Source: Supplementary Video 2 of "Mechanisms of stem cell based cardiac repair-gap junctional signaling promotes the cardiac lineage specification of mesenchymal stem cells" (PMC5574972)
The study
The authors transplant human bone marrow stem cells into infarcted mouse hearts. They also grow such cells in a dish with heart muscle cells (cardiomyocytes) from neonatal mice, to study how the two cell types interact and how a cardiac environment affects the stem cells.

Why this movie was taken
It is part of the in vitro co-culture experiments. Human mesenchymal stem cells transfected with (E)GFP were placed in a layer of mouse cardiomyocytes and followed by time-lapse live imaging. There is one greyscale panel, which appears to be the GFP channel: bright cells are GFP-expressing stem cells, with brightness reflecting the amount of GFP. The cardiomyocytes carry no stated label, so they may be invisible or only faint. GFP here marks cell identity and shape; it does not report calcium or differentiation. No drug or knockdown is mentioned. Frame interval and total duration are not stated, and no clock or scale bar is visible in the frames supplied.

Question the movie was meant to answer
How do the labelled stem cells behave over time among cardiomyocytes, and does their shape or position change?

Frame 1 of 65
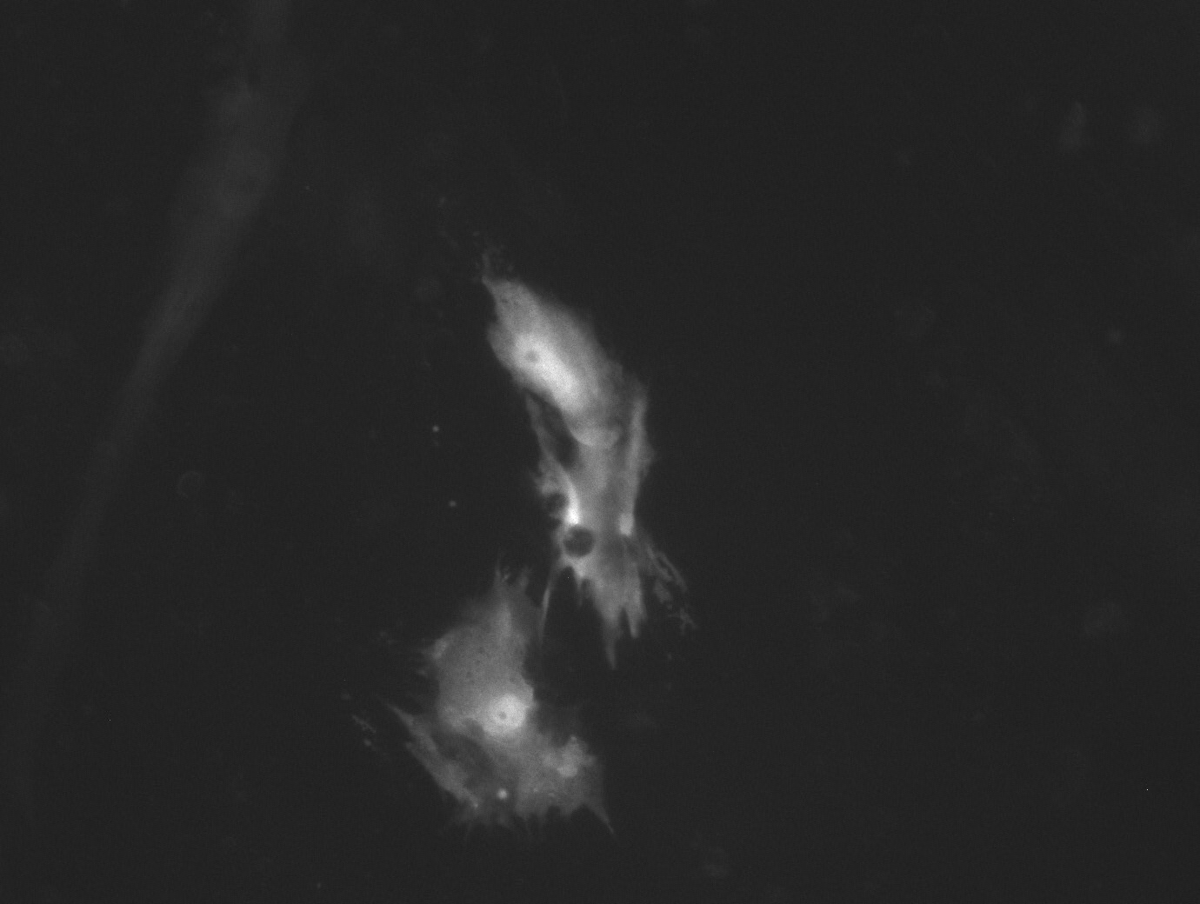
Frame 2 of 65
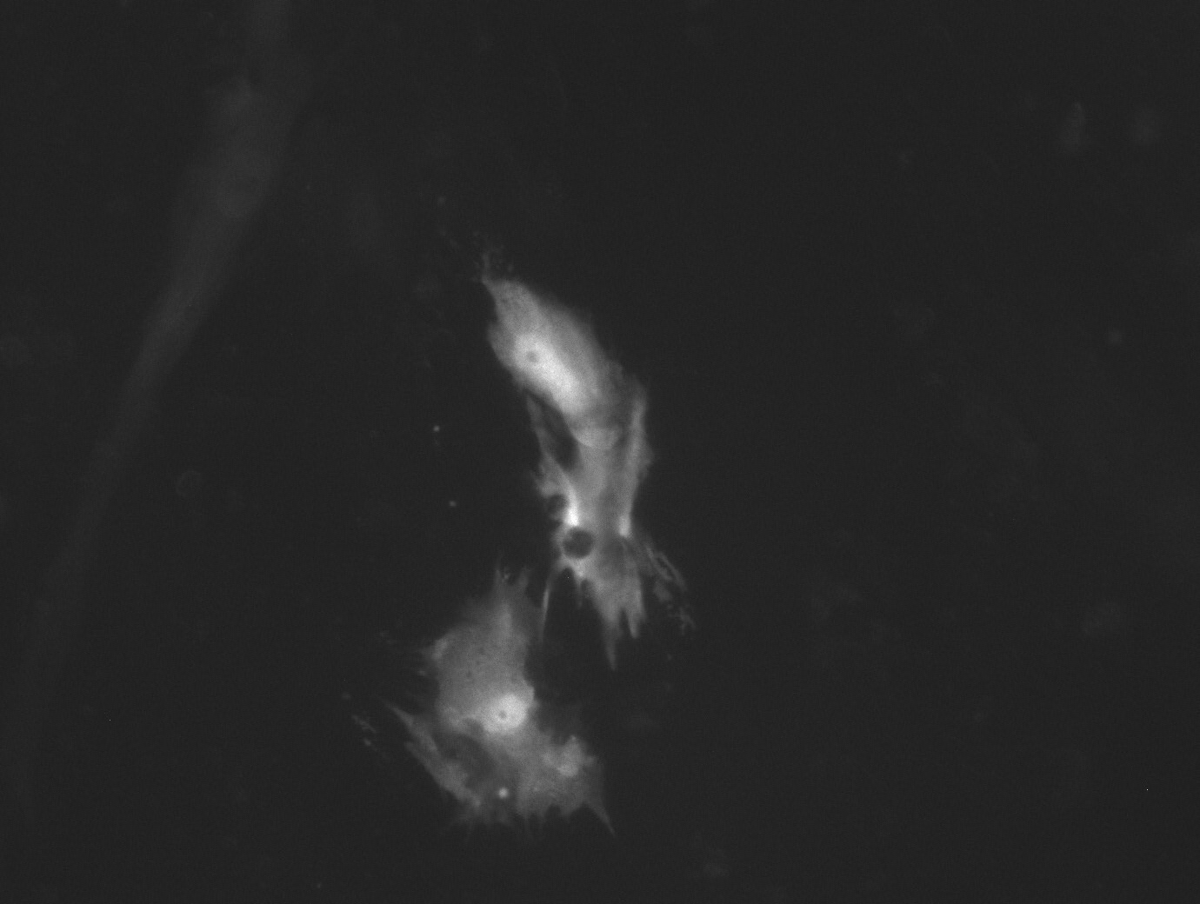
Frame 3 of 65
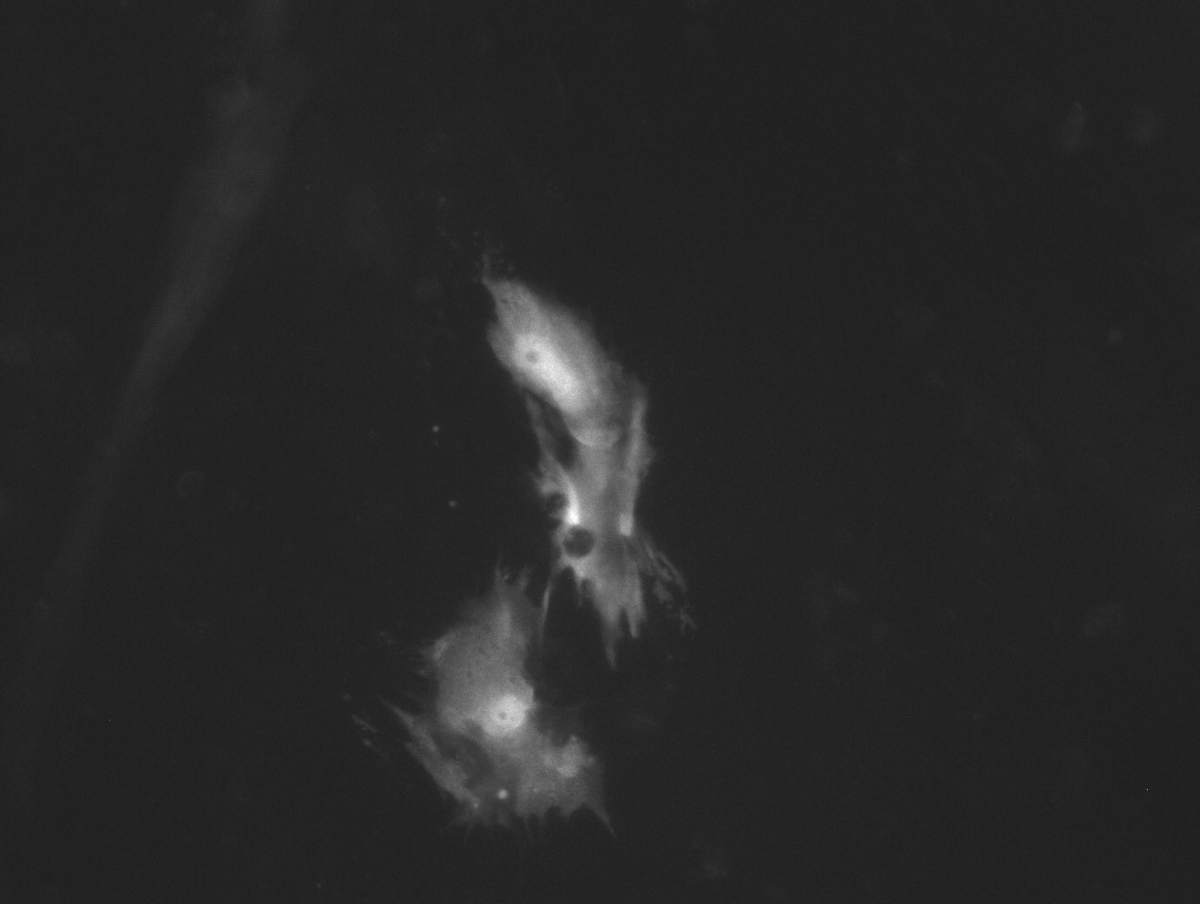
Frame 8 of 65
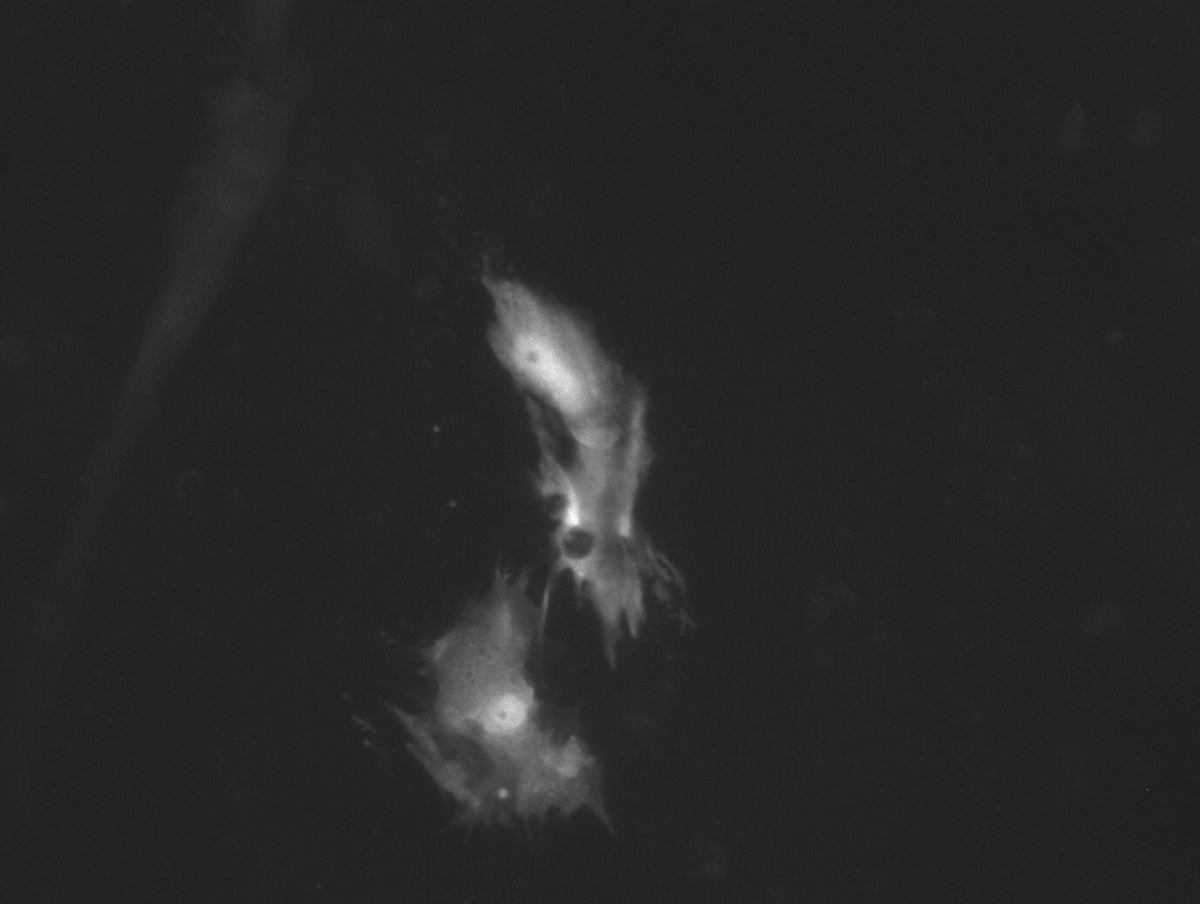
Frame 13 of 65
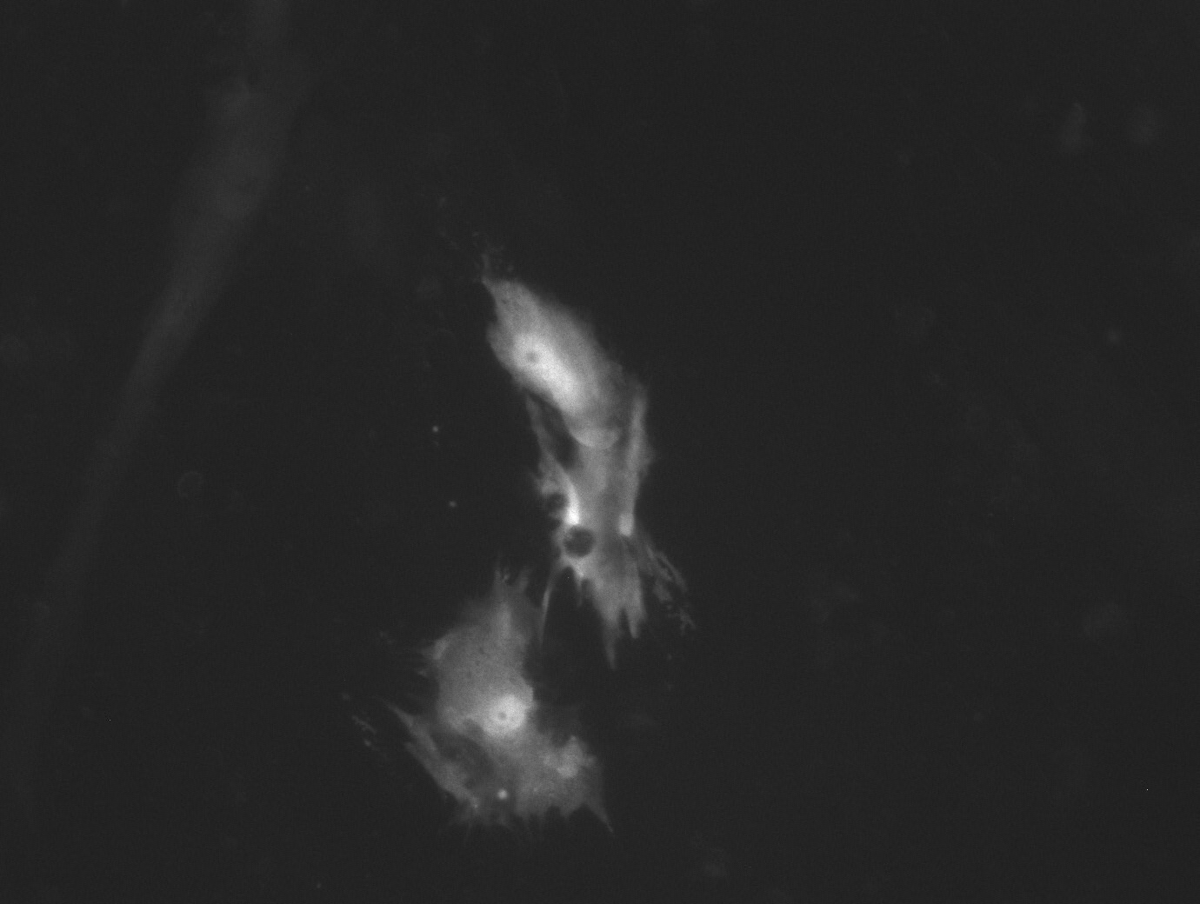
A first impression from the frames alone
The stem cells lie inside a convergent, reversible strain field that reaches well beyond their own GFP-filled outlines. Seen: on each pull (clear at frames 26, 38, 44 and 58) the middle of the upper group and the nucleus of the lower cell draw together. The separate dim cell and the faint outlines on the opposite side also shift inward, then everything recoils while tapered tips hold. Opposed directions rule out simple stage drift. Known: cultured cardiomyocytes beat spontaneously and pull on cells and matrix attached to them. Inference: a contracting unlabelled layer carries the stem cells. It is notable that the visible motion converges near the labelled cells, so a stem cell that shortens, or a cardiomyocyte bridging the gap, could be at the focus. The movie cannot tell active from passive movement.

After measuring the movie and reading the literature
Stem cells twitch with a beating cell layer
In one recording, glowing stem cells and faint structures far from them jerk by a fraction of a micrometre on the same beats, but the motion has several directions rather than one pull centred on the stem cells, and the paper already says that the stem cells move with the beating heart cells.

What cannot be tested comes first: there is no dish without cardiomyocytes and no experiment that stops one cell type, so whether the stem cells pull or are pulled stays open.

The twitching itself is real. In this one field, 2 of 2 bright stem-cell groups beat together (r = 0.94). The middle of the upper group moves about 1.1 px down and the lower nucleus about 1.0 px up, roughly a third of a micrometre by the bar in Fig. S3. The pattern inside the cells repeats between independent halves of the movie (r above 0.99), and all 4 named frames are contraction peaks. Tips move little, though the upper one shifts 0.2 px.

Motion also extends beyond the GFP outlines: 282 of 1660 outside windows follow the beat, against 0-7 in time-shifted controls. Three small marks stay still while others move in opposite directions, which rules out stage shift or rescaling. An earlier claim of mine, that all marks on the left were still, was wrong.

The single convergent field is not supported. The dim cell's nucleus and the right-hand outlines do move inward, but the lower dim-cell region moves outward in 32 of 32 windows. Of 9 coherent patches, 1 is clearly inward and 4 clearly outward, and the best-fitting centre is at the image edge. Local convergence between and on the two bright groups remains.

My preferred reading, at 0.75, is a beating layer with several local centres carrying the stem cells along. Phase contrast shows a dense layer around them. In the other movie, one GFP cell's arm shares its beat with 4 of 6 neighbouring regions. This shows shared timing, not cause. Against it, the strongest local convergence lies on a stem cell, and the red/green ratio in that other GFP cell rises with the beat (r 0.62-0.75), which allows a genuine calcium signal. Yet raw red falls together with green, so movement or focus dominates. The paper's alpha-actinin image shows no clear striations. An active share or a fused hybrid remains possible.

The source paper already reports contraction with surrounding cardiomyocytes and says that active and passive motion were not separated. Figs 5, 6, 7, S3 and S4 contain no motion map. Beating sheets with several contraction sites are known. What is added is a measurement in one field, so I score it low.

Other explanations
(1) Active stem-cell shortening as main driver, 0.15. For: strongest fitted convergence (-4.8%) lies on the upper group, y 500-510, x 600-620; the paper stains alpha-actinin in MSCs; in Video 1 the red/green ratio of the GFP cell rises on the beat (r 0.75 whole mask, 0.62 core; controls at most 0.64 and 0.53), compatible with a real calcium rise in the stem cell. Against: raw red does not rise but falls 0.22-0.36%, together with green (-0.50%; red-green r 0.82-0.93), so motion or focus dominates and the ratio could also reflect an overlying myocyte; Fig. 6c shows alpha-actinin in fibres and at the edge, no striations; distant structures beat too. (2) Contractile stem cell-myocyte hybrid, 0.06: fusion documented in PMC4498233, not testable here. (3) Stage, focus or scale artefact as the whole cause, below 0.02: opposed motion, 3 still marks and a non-affine field. The lower nucleus dims 0.8% on the beat, so some out-of-plane movement is possible. (4) One hidden cell in the gap moving the whole field, 0.02: against the mixed directions; a local cell bridging only the two groups is not excluded and falls under the best explanation.

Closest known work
Nearest: PMC5574972 (source, opened in passages): same movie, same beating, same active/passive doubt. Left as new: only the measured size and the mixed-direction map, in one field. PMC4498233 (opened in passages): human MSCs on neonatal rat myocytes flash calcium with myocyte contraction; 25-40% acquire transients through fusion; early hybrids contract, most late ones do not. Differs: calcium and fusion, not displacement. PMC7511828 (opened in passages): motion vectors in human iPSC-cardiomyocyte sheets, contraction starting from multiple sites and a centre that may be passively stretched. Differs: no stem cells. PMC3170333 and PMC4632504 (opened, no passage matched my search words, checks, so no claim). PMC5720736, PMC9771596, PMC3319595 seen only as search results.

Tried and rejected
Global focus: a fitted point (y 364, x 573) was not converged upon. Gap-centred test failed. The first coarse centre search gave NaN values; repeated in a check, the best centre is at the left image edge (y 505, x 55; mean cosine 0.42, 76% inward), not near the stem cells. Fine divergence alternates in sign between adjacent patches, so only the broad pattern is trusted. Delay: far regions are at lag 0, but the lower cell's bottom edge correlates better one frame later (0.72 against -0.53, opposite signs), so delay and recoil cannot be separated at this sampling; a second motion component holds 8.8% of variance. My earlier comparison of red and green fluctuation in Video 1 (0.17% and 0.13%, red +0.52) used a box including other cells; the GFP-masked test replaces it. First run stopped on an argument error.

